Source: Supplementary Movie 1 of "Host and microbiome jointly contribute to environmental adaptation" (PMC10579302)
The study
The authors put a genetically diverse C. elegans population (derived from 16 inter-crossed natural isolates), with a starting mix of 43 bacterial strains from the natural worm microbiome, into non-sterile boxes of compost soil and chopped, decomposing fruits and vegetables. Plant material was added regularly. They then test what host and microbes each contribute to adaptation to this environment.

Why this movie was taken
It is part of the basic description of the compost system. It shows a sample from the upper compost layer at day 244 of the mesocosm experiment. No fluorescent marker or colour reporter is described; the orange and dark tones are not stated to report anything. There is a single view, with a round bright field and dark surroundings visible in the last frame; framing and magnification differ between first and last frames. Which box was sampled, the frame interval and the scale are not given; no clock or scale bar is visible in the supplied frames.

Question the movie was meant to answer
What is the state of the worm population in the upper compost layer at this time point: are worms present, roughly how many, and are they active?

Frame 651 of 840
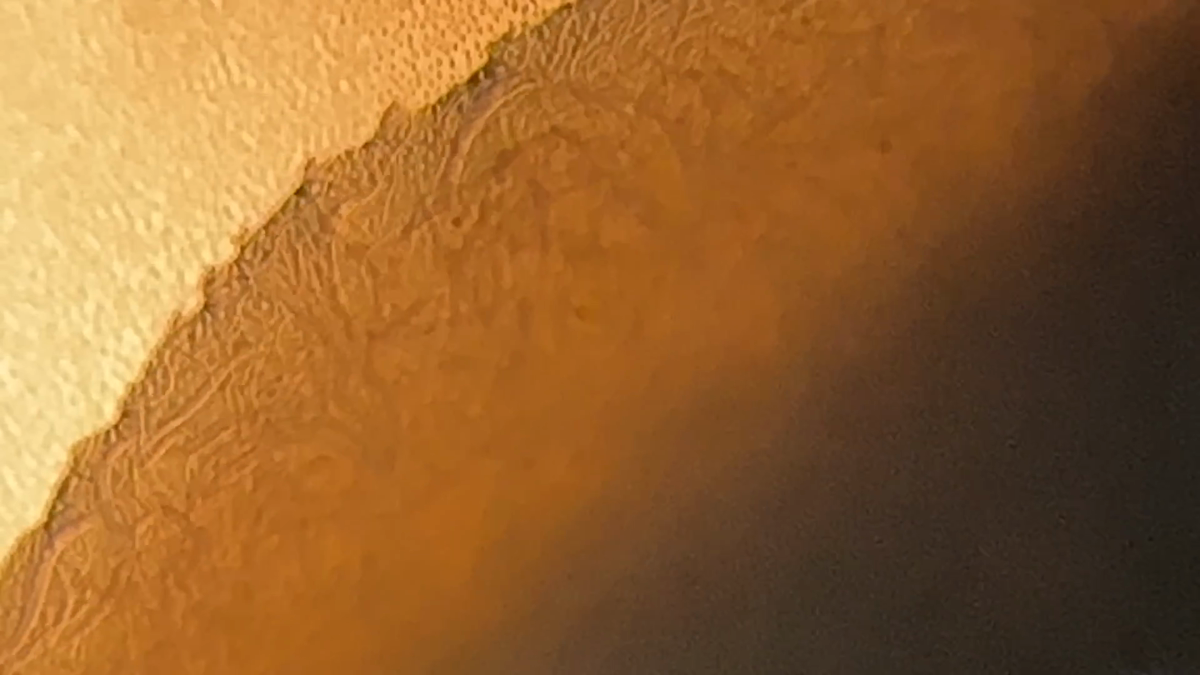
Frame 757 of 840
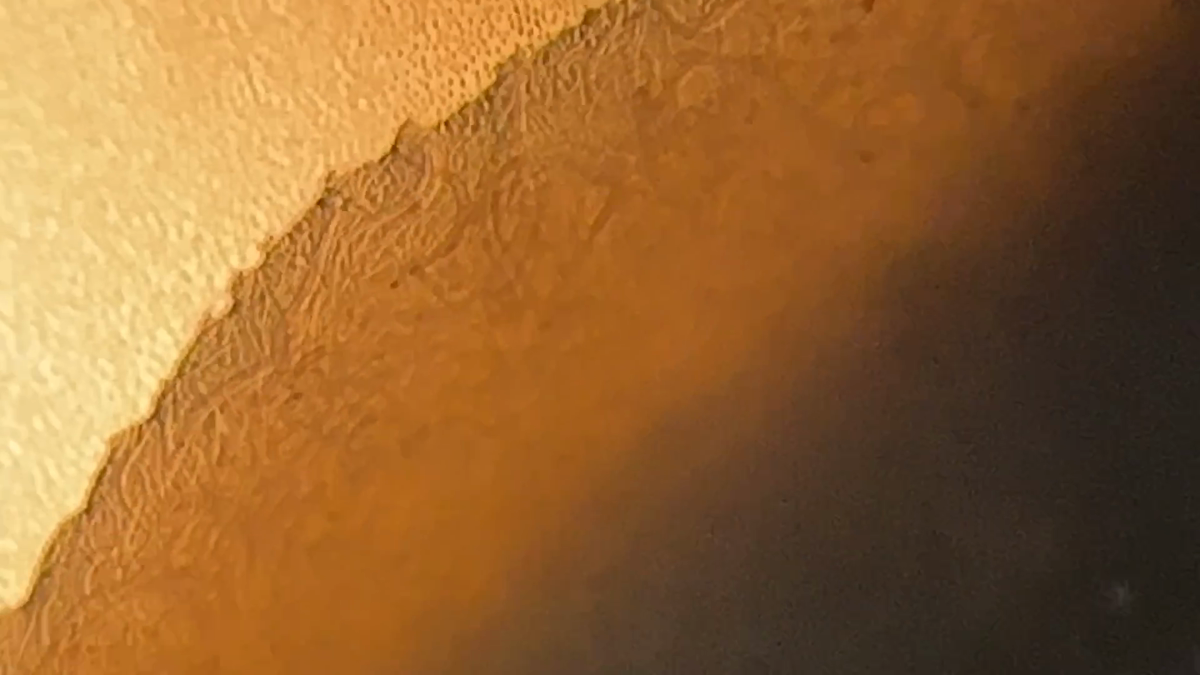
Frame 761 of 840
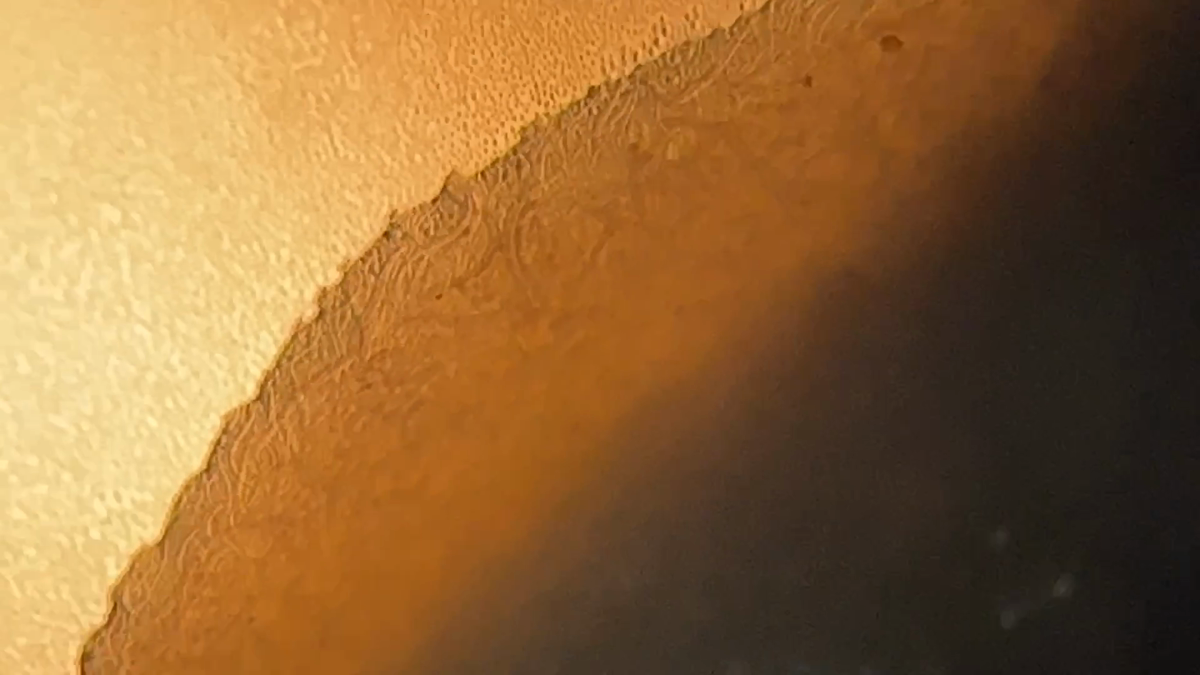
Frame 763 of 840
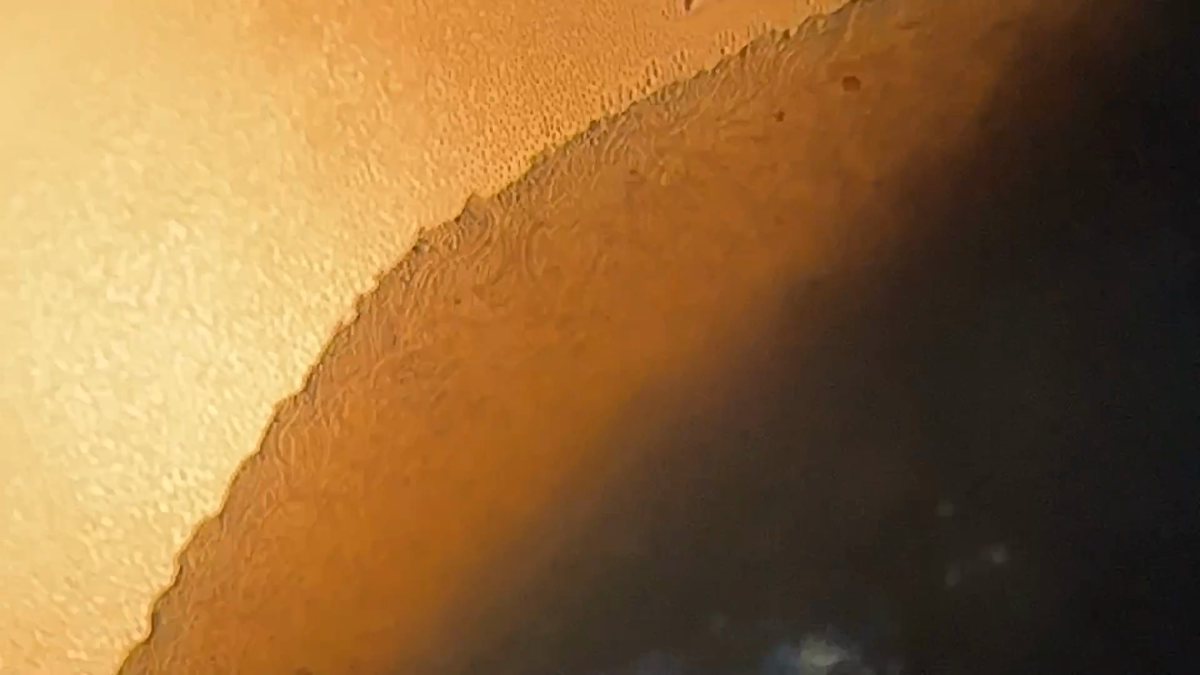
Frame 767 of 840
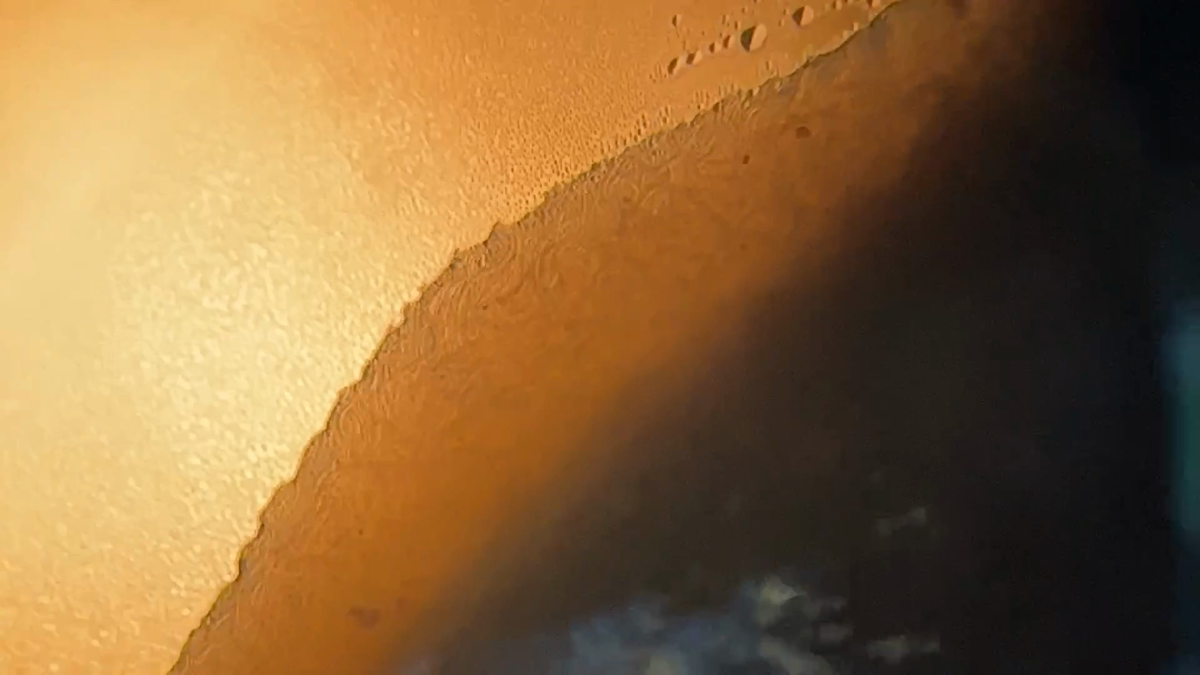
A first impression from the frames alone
A long, smooth, wavy body persists among much shorter worms and may be a large adult. Seen: a long continuous outline beside the lower edge is a pale curved strand around 623-671, an oblique line at 695 and a full S-bend at 719. A long arc lies in the same stretch at 743. Slender neighbours crossing it are clearly shorter. In several frames a smooth, differently toned band about a body wide runs along the strand (647-671, 719, 743), as a thick body with two refractile sides might look. Known: adult C. elegans are several times longer and wider than young larvae. Inference: one or a few large worms move along the edge, which would indicate mixed stages and possibly recent reproduction. Against this, head and tail are not resolved, the frames shown here cannot prove one continuous identity, and several worms end to end could look the same.

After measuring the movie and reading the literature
Possible large worm among many small ones
Long smooth bands lie along the edge of a compost film among much shorter worms, but they are at least two separate structures, tests did not show that either is one worm, and finding large and small worms together would be ordinary because the authors' own other movies show it.

The test that the claim most needed came out mixed to negative. If the long strand were one worm, an unaided trace between its ends should follow one smooth path from frame to frame. Over 20 decoded frames (683-721), 9 traces were smoother than all 13 same-place controls from earlier in the movie, six of them in a row at 683-693. But 12 of 20 jumped by more than 25 px, ridge strength beat every control in only 1 of 20, and no steady travelling bend was seen. Traced length cannot help, because control paths between the same ends are about as long.

What is seen is still real. The camera is static at tested frames 601-745, and long bands stand out by eye. With hand-set anchors the upper band measures 230-267 px in 9 frames and is straighter than shifted paths in 7 of 9, though brighter in only 3 of 9; those anchors favour smoothness. Seven short neighbours measure 37-57 px. A paired outline about 10 px across appears in 2 of 6 profiles, and similar pairs occur beside some short strands.

The first reader's single strand is at least two. A lower band is present while the upper one forms at 671-677. The upper one comes together from pieces at 669-683, and its lower part separates at 719-729. Its full span cannot be taken as one animal's length.

I put at least one large worm at about 55%, and one body spanning the whole upper band at about 15%. Aligned or bundled shorter worms stand at about 30%; crowded C. elegans do form water-held bundles. A crease or seam is about 12%. Stage, species and egg-laying are untested: no head, tail, egg or scale is visible.

The wider biology does not depend on this strand. Both companion movies, 2 of 2, show large and small worms in one field, and so does Fig. 1B. The paper calls the populations proliferating and cites these movies, founded its boxes with worms of different stages, and plots worm size only for common-garden worms in Fig. S2; Fig. 2 plots offspring. Nothing I read stages the day-244 sample. Mixed stages are already reported in a laboratory mesocosm (PMC10929012) and in wild rotting plants (PMC3414772).

Nothing new is established. A real long outline was over-read as one animal; washing out and staging the worms would decide whether an adult was there.

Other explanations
1. Shorter worms end to end or in a bundle, about 30%. For: B assembles at 669-683 and parts at 719-729; the free trace breaks often (12 of 20 jumps); crowded C. elegans form bundles held by surface tension (PMC6379388). Against: no step is visible by eye in the smooth outline at 683-693.
2. Crease, meniscus or seam between edge-aligned and interior worms, about 12%. For: the blue-grey band is on the margin side, changes width and merges with the dark rim. Against: paired outline in 2 of 6 profiles.
3. Compression or sharpening, under 5% as the whole cause. For: oil-paint texture and regular jumps in frame difference about every 60 frames limit width and continuity. Against: a changing shape under a static camera.
4. A large worm of another nematode species in non-sterile compost: not excluded, no positive evidence; it falls within the 55%.

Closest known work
Nearest opened paper: PMC10929012 (by keyword), a laboratory soil-and-apple mesocosm with percentages of L1, L3-L4 and adults. Same: mixed stages in a semi-natural laboratory system. Differs: synchronised L1 start and short term. Left as new: nothing established.
PMC3414772 (opened by keyword): staged counts in wild rotting fruit and stems, with adults and larvae together. Same: mixed stages in rotting plants. Differs: wild, staged directly.
PMC6379388 (opened by keyword): bundles of crowded dauers held by surface tension. Same: aligned crowded worms. Differs: dauers, on glass, plastic or agar.
PMC7202895 and PMC6522220 (search result only, a check, not opened): aggregation and swarming.

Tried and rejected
One persistent worm from 623 to 743: rejected (A and B coexist; B joins and parts). Constant traced length as evidence: withdrawn, because control paths between the same ends are about as long. Travelling bend: looked for in the curvature map, none seen; because traces jump, this does not exclude one. Camera motion: rejected for tested frames 601-745. Duplicate frames: none below the threshold. Automatic fragments as two size classes: rejected, method missed B. Ridge strength: not discriminating. A check failed and a check returned nothing; a check replaced them. Cannot be run here: absolute size, staging, egg check.

